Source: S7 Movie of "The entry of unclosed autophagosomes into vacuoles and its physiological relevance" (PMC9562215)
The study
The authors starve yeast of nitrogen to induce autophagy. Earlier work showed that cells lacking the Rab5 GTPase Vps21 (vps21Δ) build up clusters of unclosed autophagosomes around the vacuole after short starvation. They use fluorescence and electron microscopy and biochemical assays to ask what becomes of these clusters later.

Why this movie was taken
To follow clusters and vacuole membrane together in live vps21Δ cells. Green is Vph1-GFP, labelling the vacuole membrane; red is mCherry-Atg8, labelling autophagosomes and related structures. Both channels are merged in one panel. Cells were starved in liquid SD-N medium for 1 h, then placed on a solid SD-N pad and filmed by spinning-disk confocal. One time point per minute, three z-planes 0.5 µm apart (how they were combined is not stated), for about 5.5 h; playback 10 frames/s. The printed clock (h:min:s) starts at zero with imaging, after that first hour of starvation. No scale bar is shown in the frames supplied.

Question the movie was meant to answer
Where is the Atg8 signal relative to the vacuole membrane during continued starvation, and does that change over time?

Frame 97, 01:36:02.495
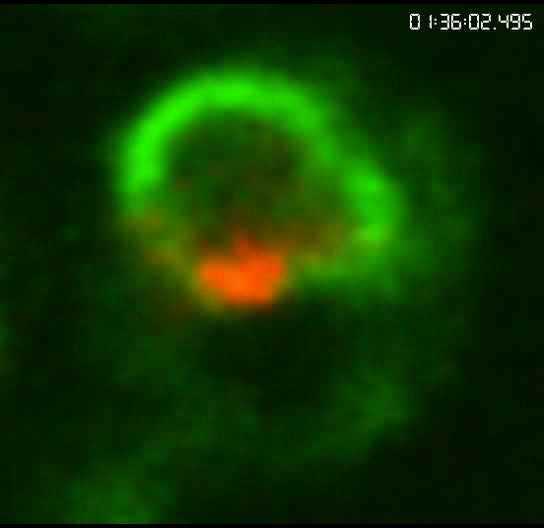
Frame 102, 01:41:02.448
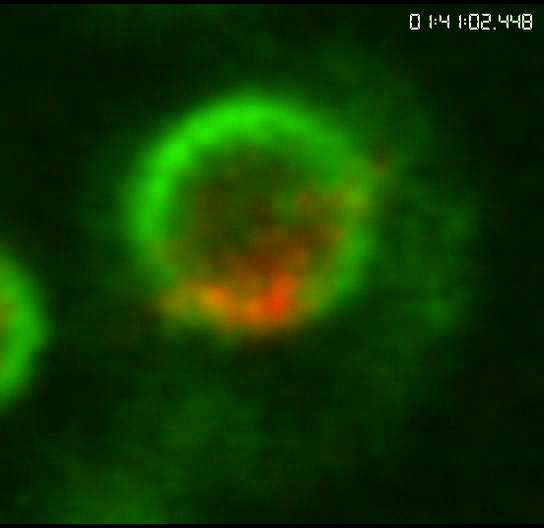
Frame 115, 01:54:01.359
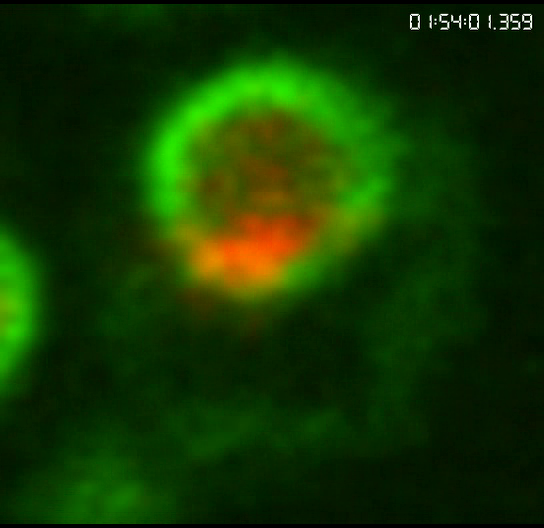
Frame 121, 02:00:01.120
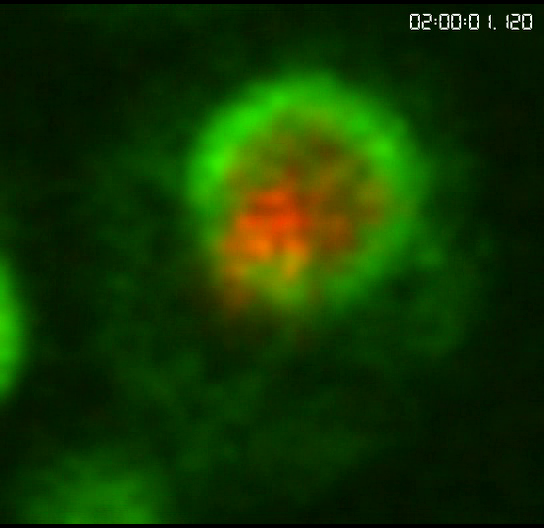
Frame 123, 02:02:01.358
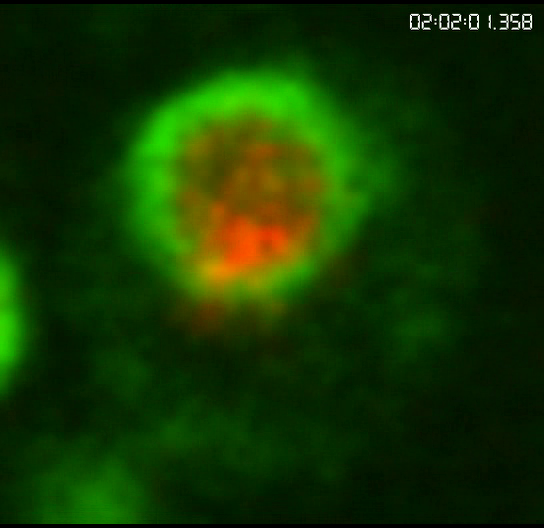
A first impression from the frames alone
The rise in lumenal mCherry and the Vph1 refill follow directly after a vacuole-vacuole fusion. Seen: a neighbouring compartment is pressed against the vacuole at frame 95, one outline runs around a bulge at frame 97, and the ring is round at 102 to 104. The lumen is dark at frame 95, faintly mCherry-positive at 102 to 104 and clearly so at 113 to 115, while the bright cluster is still at the rim. Established: homotypic fusion and autophagosome fusion use the same Ypt7 and Vam3 machinery. Inference: the fusion may license entry by supplying membrane, lipids, HOPS or SNAREs, or by disturbing the contact domain. The order is suggestive in one cell, but could be coincidence.

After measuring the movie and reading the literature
Cargo fills the vacuole just after vacuoles merge
In the one starved yeast cell filmed, the vacuole merged with a smaller neighbouring compartment and within minutes began to fill steadily with a red autophagy marker, but one event in one cell cannot show that the merger caused the filling.

The tests that would show cause cannot be run: there is one live movie with one usable cell, and no block of vacuole fusion. The count is 1 of 1 clear merger followed by filling, or 1 of 2 if a blurred earlier one is included.

Cells lacking Vps21 stall: unclosed autophagosomes pile up on the vacuole and enter only after long starvation. The first reader proposed that here entry follows fusion of the vacuole with a neighbouring Vph1 compartment.

The merger is real. A second compartment is pressed on the vacuole at frames 95-96 with a bright contact patch, shares one outline at 97, and is absorbed by 99-100. Radius goes from 46.4 to 51.7 half-resolution pixels at unchanged sharpness, though it had already risen from about 41.

The lumenal rise is real. Away from the cluster, mCherry is 13-14 units just before merger, then climbs about 2.3 units per minute to 94. The fitted break, frames 95-98, survives focus correction, but its bootstrap range reaches back to 75-85.

Several measurements cut against the tidy order. Lumenal signal reached 52 at frame 89, tracking defocus, and exceeds the earlier maximum for good only after 106. Vph1 on the right is mostly present before the outlines merge, while beneath the cluster it returns more than 10 min later. Outside this event, size steps and lumenal slope are unrelated (r=0.003), and apparent size tracks sharpness (r=0.73). A possible merger at frames 6-9, with the cluster alongside, led to no filling, although those frames are blurred.

Cause stays untested. A shared recovery of Ypt7/Vam3 fusion competence, or chance, explains the order as well; population entry is starting then anyway. vps21Δvam3Δ cells with fragmented vacuoles still process some GFP-Atg8, and cells lacking Pep4 and Prb1 still take clusters in by 8 h, which weakens fusion-delivered protease as a requirement. The neighbour carried a faint red streak, so the first units may be delivered content.

The passages of the paper that I found do not mention the merger; Fig 5C steps over it between 1:30 and 1:40. Nearest in print is the vac8Δ study, where restoring vacuole fusion partly restores autophagy in populations (PMC6678646). Only the minute-scale order in this one cell is left as new: a lead, not a finding.

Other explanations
1. Fusion licenses cluster entry by adding membrane, lipid, SNARE/HOPS or protease (about 15%). For: tight timing; a ramp rather than a step; in the paper Prb1 overexpression raises vps21Δ cells with soluble vacuolar GFP (about 17 to 35%, Fig 7B), so protease delivery would fit. Against: a possible merger at frames 6-9, with the cluster alongside, was not followed by filling; where the ring fits well, far-half lumen red is 10-25 at frames 8-19 and 10-16 at 43-47. That merger is blurred and its fits are poor in several frames. vps21Δvam3Δ cells have fragmented vacuoles yet still process GFP-Atg8, about 27% against 42% at 8 h (read from S4C). vps21Δpep4Δprb1Δ cells still show vacuolar GFP-Atg8 by 8 h like vps21Δ (Fig 2B), so delivered protease is not essential.
2. Content delivery: the neighbour carried red (about 10% as main source). For: red streak in it at 95-96; upper-lumen red goes 12.8 to 22.5 at the merger frame. Against: the later gain of about 70 units over 30 min is a ramp; a separate step of 8-10 units hardly improves the fit (rmse 5.06 to 4.97). It may explain the first few units.
3. Focus or rotation (about 5%). For: lumenal red tracks defocus before fusion and size tracks sharpness. Against: the hinge survives a sharpness covariate and a sharp-only subset; lumenal red persists to frame 330 with a sharp ring.
4. Entry begins slightly before fusion (about 5%). For: break ranges reach 75-85. Against: lumen is dark in sharp frames 94-96.

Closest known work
NEAREST besides the source: PMC6678646 (opened). vac8Δ has fragmented vacuoles and poor autophagy; oleate or glycerol restores one round vacuole and partly restores pexophagy and bulk autophagy. Same: a population link between vacuole fusion and cargo uptake. Differs: another mutant, no time order in single cells, and Vac8 has direct autophagy roles. LEFT AS NEW: only the minute-scale order of one vacuole merger and one lumenal onset in one vps21Δ cell.
PMC9562215 (opened, source): same cell, same entry, Ypt7 and Vam3 needed; no vacuole-fusion timing found.
PMC10607680 (opened): Vph1-GFP/mCherry-Atg8 clusters in snf7Δ and vps21Δ; notes that several mammalian lysosomes fuse with one phagophore; no vacuole-fusion timing in passages found.
PMC11508585 (opened): review; fusion sites and regeneration left open.
PMC6168255, PMC6276844, PMC6347229, PMC5626503 (not opened, abstract openings): fusion machinery or vps21 background. Seven searches gave no matching claim.

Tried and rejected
Rejected as sole cause: bleed-through or gain change (top-ring red flat), duplicated frames, focus alone. The first ring fit hit its bound of 50 and was replaced. Other size steps (frames 183, 206, 296) were tried as further fusion tests; all come with sharpening (+12 to +19) and have slopes 0.59, -0.15 and 1.28, so they are not fusion events to count. The shift test (7 of 263) is at its floor and adds little. Early-frame ring fits failed in several frames (for example 10, 23, 26, 39, where the fit lands on the cluster or a lobe), so the early merger is only weak counter-evidence. Cluster-to-lumen mass balance was abandoned because the cluster clips. The cell at the left edge is mostly out of frame and was not measured.

